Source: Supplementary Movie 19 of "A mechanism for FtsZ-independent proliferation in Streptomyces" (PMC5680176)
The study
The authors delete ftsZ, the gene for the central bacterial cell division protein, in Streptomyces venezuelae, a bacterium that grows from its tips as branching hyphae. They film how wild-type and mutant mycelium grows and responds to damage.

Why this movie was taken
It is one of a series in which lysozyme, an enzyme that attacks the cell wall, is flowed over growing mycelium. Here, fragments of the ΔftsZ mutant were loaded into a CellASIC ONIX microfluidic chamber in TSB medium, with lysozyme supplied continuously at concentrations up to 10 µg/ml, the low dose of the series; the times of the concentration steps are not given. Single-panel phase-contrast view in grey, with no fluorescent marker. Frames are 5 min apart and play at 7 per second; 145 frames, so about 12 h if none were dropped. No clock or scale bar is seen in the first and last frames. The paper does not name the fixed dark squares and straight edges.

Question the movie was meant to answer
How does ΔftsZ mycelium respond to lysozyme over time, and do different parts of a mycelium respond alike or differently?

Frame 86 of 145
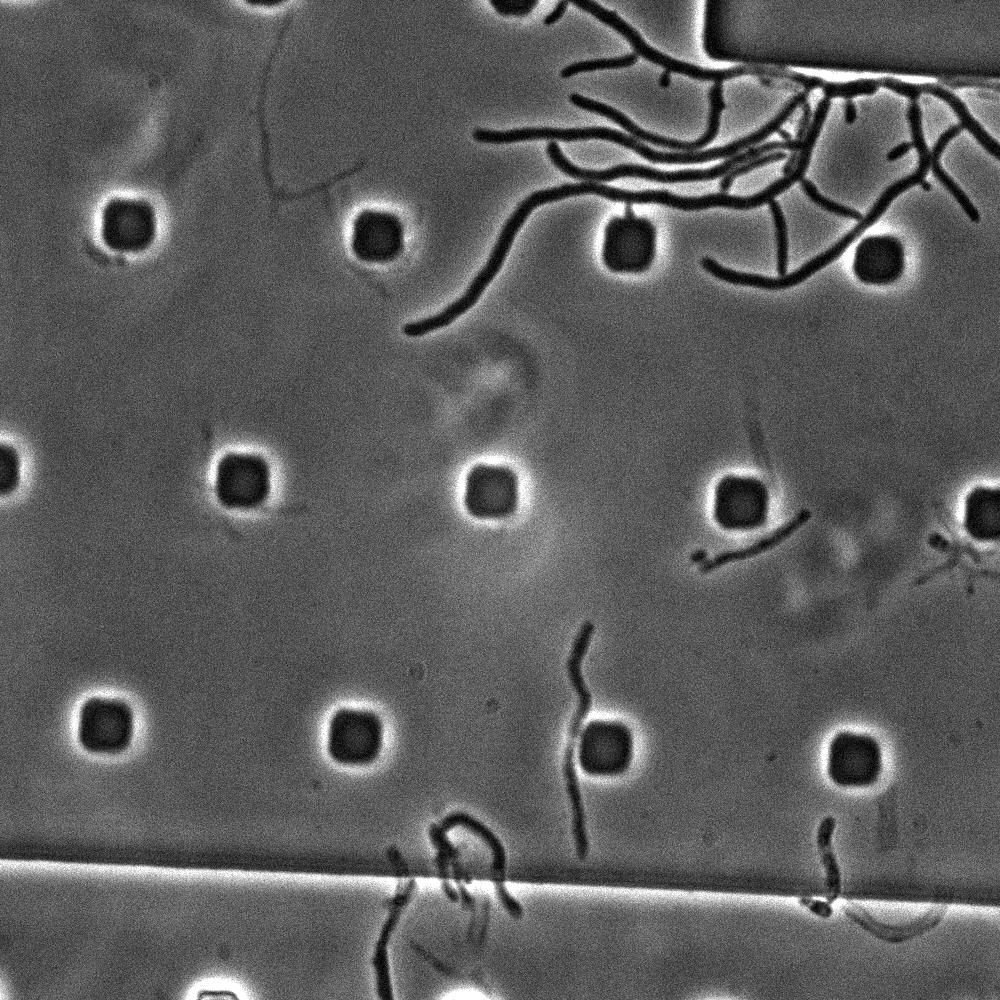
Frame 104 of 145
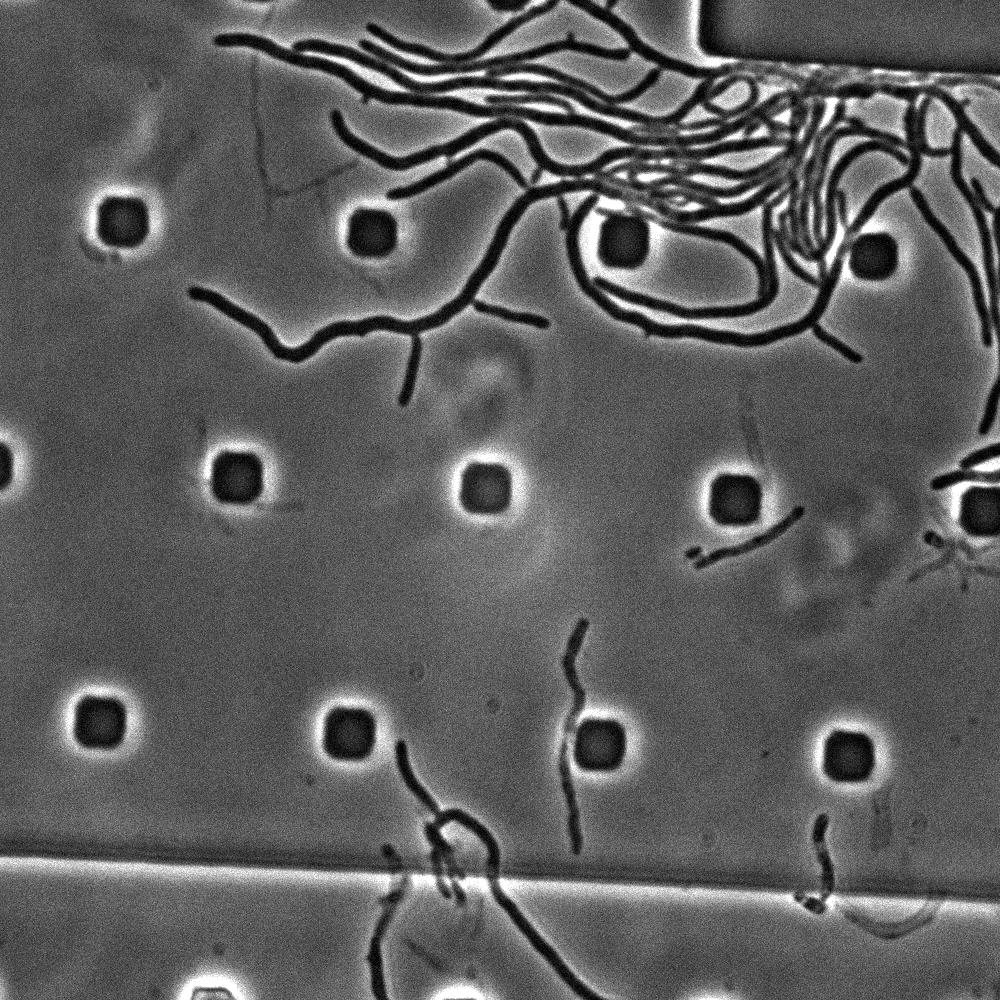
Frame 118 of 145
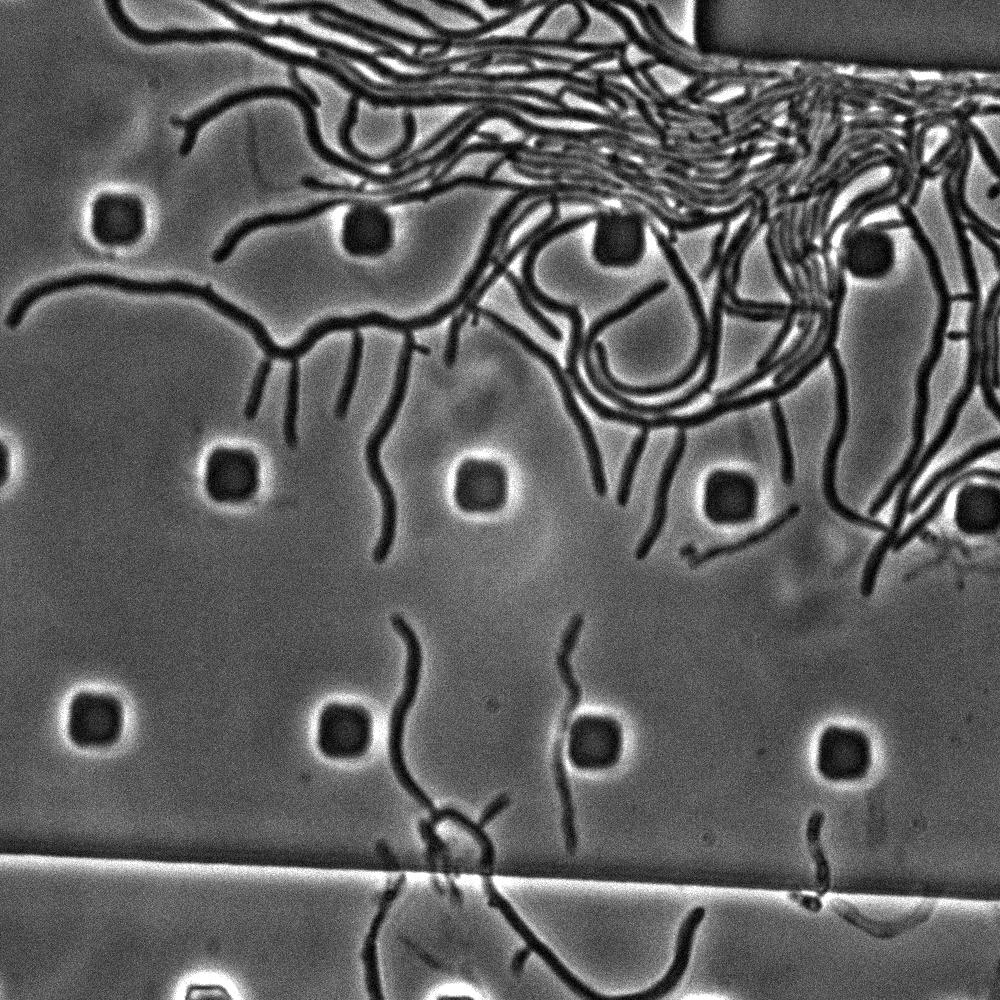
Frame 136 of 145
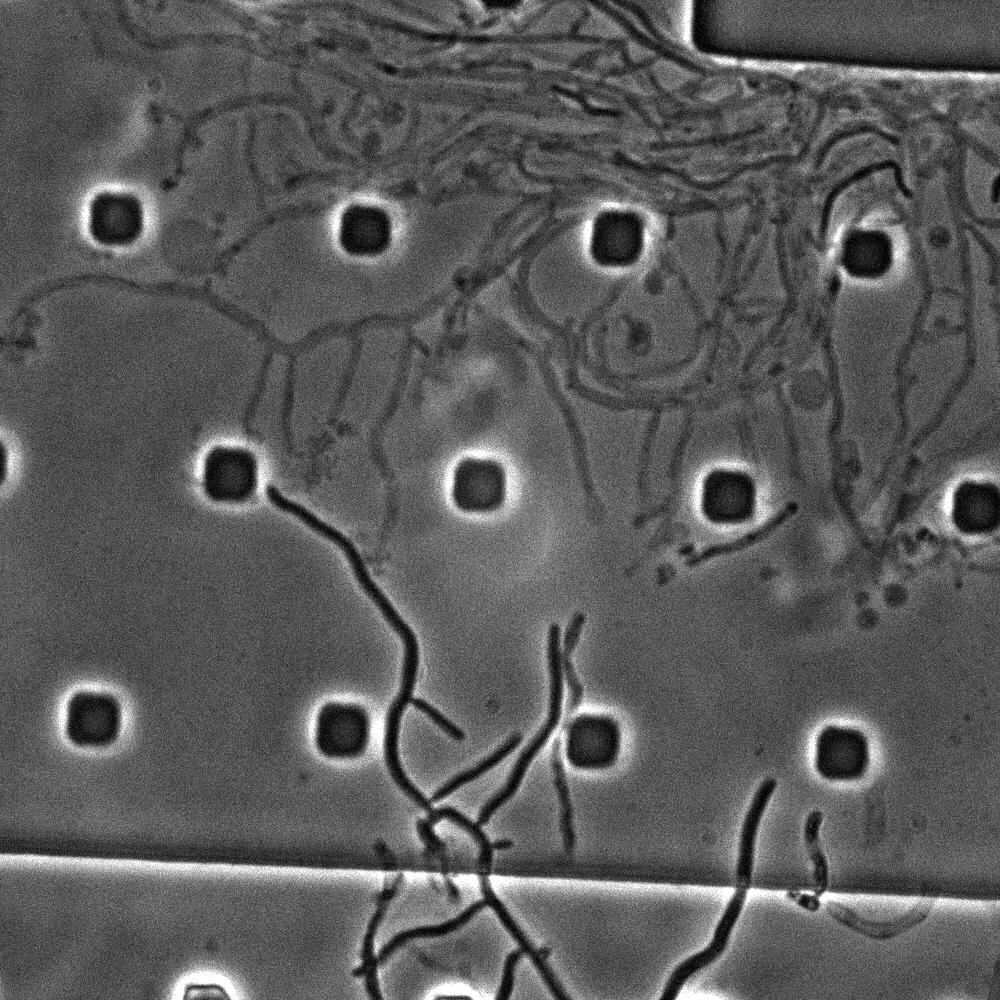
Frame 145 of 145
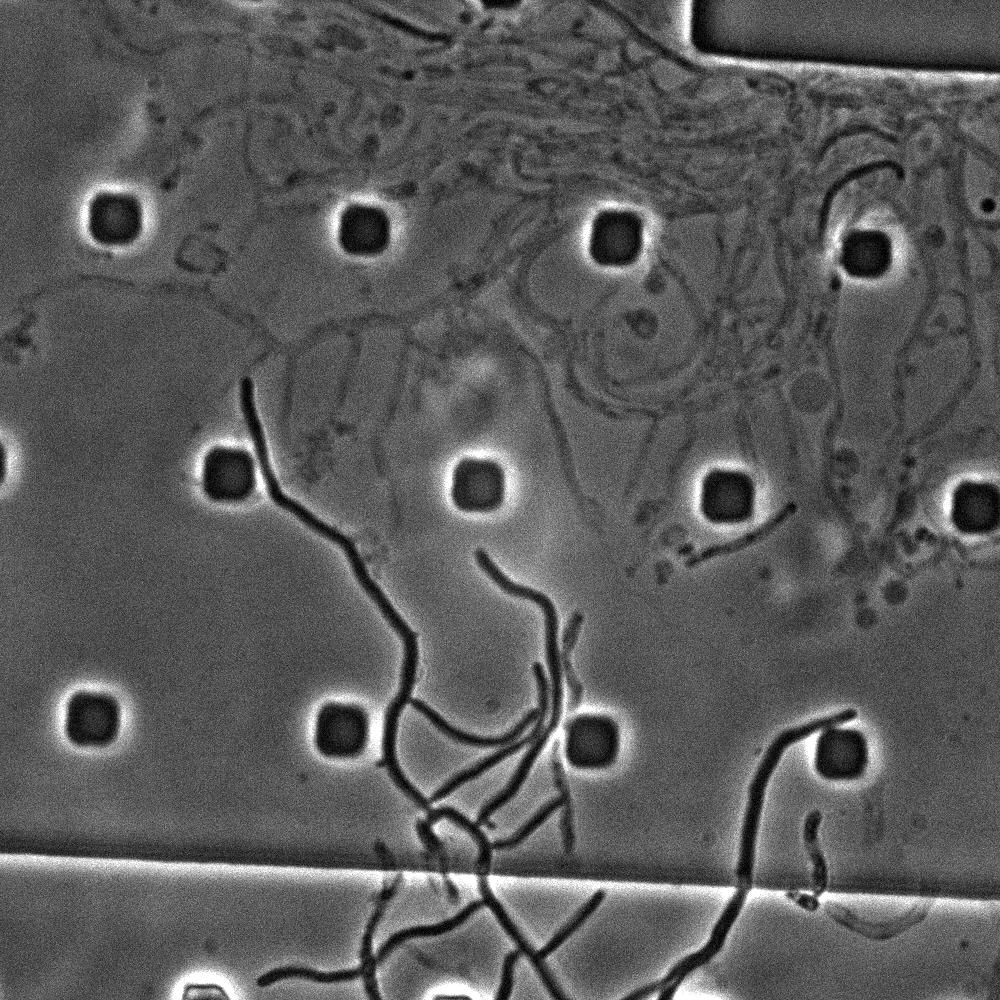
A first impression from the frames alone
Whole-network growth arrest at full hyphal density, about an hour before emptying, while a neighbouring mycelium keeps growing. Seen: tips of the large network reach almost full length by frame 120, and between frames 124 and 132 they do not advance although the hyphae stay dark. The notes put the stop between 595 and 600 min, followed by a slight drawing back. The survivor's tips advance clearly in the same frames. Established: tip extension needs turgor and a working membrane, and ΔftsZ hyphae lack cross-walls. Inference: a loss of turgor or membrane potential spread through the shared cytoplasm, perhaps from a breach outside the view, and was lethal long before bulk contents were lost. Density is therefore a late marker of damage. An arrest programme or prophage induction shared by one mycelium could give the same order.

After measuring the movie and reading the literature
Whole bacterial network stops, thins, then empties later
In a Streptomyces mutant that lacks cross-walls, all ten traced tips of one lysozyme-treated network stop within a single five-minute frame and the threads thin slightly, yet the network stays dark and full for about another hour before it empties, while a neighbouring colony keeps growing.

What is untested comes first: no dye, timed lysozyme step, laser cut or lysozyme-free control was available, so cause and mechanism are inference. The colony's origin is off-screen, so spread from a breach could not be mapped.

What is seen is clear. Hyphae of the ΔftsZ mutant have no cross-walls, so a mycelium should behave as one cell. In pillar-registered kymographs 10 of 10 traced network tips extend steadily and stop at frame 120. Interpolated stops of eight of them span 0.4 frame, about 2 min. Both survivor tips traced across that frame keep 7-12 px per frame. The network stays as dark as before and empties at frames 133-135, 65-70 min later.

Two further facts bear on cause. Trunks thin at unchanged darkness, from 10.8 to about 10.2 px and then to 9.3 just before emptying, against 3-4% in the survivor. Thinning with contents retained is what lost turgor should look like. Node tracking, however, did not show trunks shortening. Second, a bundle at the right edge stopped near frame 110, while network tips still grew, and emptied alone at 127-128. Two clocks and an unaffected neighbour argue against a medium change as direct trigger.

The order repeats in Movie 18, the only other continuous movie at this dose: stop at 95-96, width 9.8 to 9.4 to 8.7 px, emptying at 103-106. Pulsed Movie 20 fits in part: motion ceases at 161-163, but paling is piecemeal. At higher dose ΔftsZ grows or bulges up to emptying. In wild-type Movie 14 one tip empties while others creep on, a weak contrast because growth was already slow.

The source paper holds half of this. In 3 of 10 low-dose colonies 'the whole colony stopped growing, as if turgor was lost, but it remained phase dark for reasons that are not clear'; Movies 18 and 19 are filed under total lysis. Figs 2 and 3 and Supplementary Fig. 5 show no arrested interval. What is left as new is that both lysing low-dose networks examined pass through arrest first. Searches found no such sequence in Streptomyces.

My reading: turgor loss about 65%, spread through open cytoplasm about 55%. A holin-like or regulated arrest is not excluded. Voltage and permeability dyes with timed steps, and wash-out during the dark hour, would decide.

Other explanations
1. A medium change or lysozyme step hits all cells at once and stops growth directly. For: synchrony; step times are not given. Against: the survivor, close enough to cross a network tip, does not pause, and the right-edge bundle stopped about 10 frames earlier. Untested: the survivor may have been less damaged. About 15%. 
2. A regulated arrest, or prophage/holin activation, in one shared cytoplasm. For: abrupt arrest then lysis. Against: not needed at this dose; thinning points to pressure loss, though a holin would also cause that, so pixels cannot exclude it. About 12%. 
3. Crowding or nutrient depletion. Against: isolated leading tips stop in the same frame as crowded ones without slowing. About 4%. 
4. Hyperosmotic shock from a medium error. Would give arrest and thinning, but the neighbour is spared. About 3%. 
5. Image artefact (drift, focus, repeated frames). Excluded: survivor tips move throughout and pillars are stable. Below 1%.

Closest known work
PMC5680176 (opened, the nearest): same strain and movies; phase-dark arrest 'as if turgor was lost' in 3/10 low-dose colonies, total lysis in 7/10. Left as new: in both lysing low-dose movies (2 of 2 examined) arrest and thinning come first, 40-70 min before emptying. 
PMC8748795 (opened, passages): S. venezuelae ΔsepX lacks cross-walls and lyses often; no arrest-then-lysis timing in the passages read. 
PMC4909990 (opened, passages): cross-membranes occur without cross-walls in ftsZ deletion and can be permeable or not to GFP; bears on whether the cytoplasm is continuous; no lysis timing seen. 
PMC5519613 (abstract only): A. niger without Woronin bodies; 17% of hyphae continue growing after the second compartment is cut, 58% in wild type; analogous, but fungal and mechanical. 
PMC12884456 (abstract only): AmBisome stops fungal hyphae in under 15 min. 
PMC7283504 (abstract only): nisin depolarises and kills S. aureus. 
PMC4990651 (abstract only): membrane subcompartments in S. coelicolor.

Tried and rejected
Whole-frame grey level and unregistered differences were uninformative before lysis. Kymograph thresholds failed on A4 after frame 121 (the survivor crosses its tip), B3 at frame 120, the L1 number trace (its stop was read from the kymograph picture), and survivor tips off the drawn path; S3 was not used. In Movie 18, tips a and f could not be traced, b and e only partly, and one of three width segments lost its hypha. The bundle's lower path jumped between hyphae. Checks failed and were replaced by a check. A breach at frames 118-121 was sought and not found. On recheck, node tracking did not show consistent trunk shortening. A sharp drop of the newly-dark count in wild-type Movie 14 after frame 80 looked like a counter-example; difference images show tips still creeping, so that counter misses slow growth, and its spikes at 80 and 94 are displacements. I therefore rest the main claim on kymographs, not on the counter.

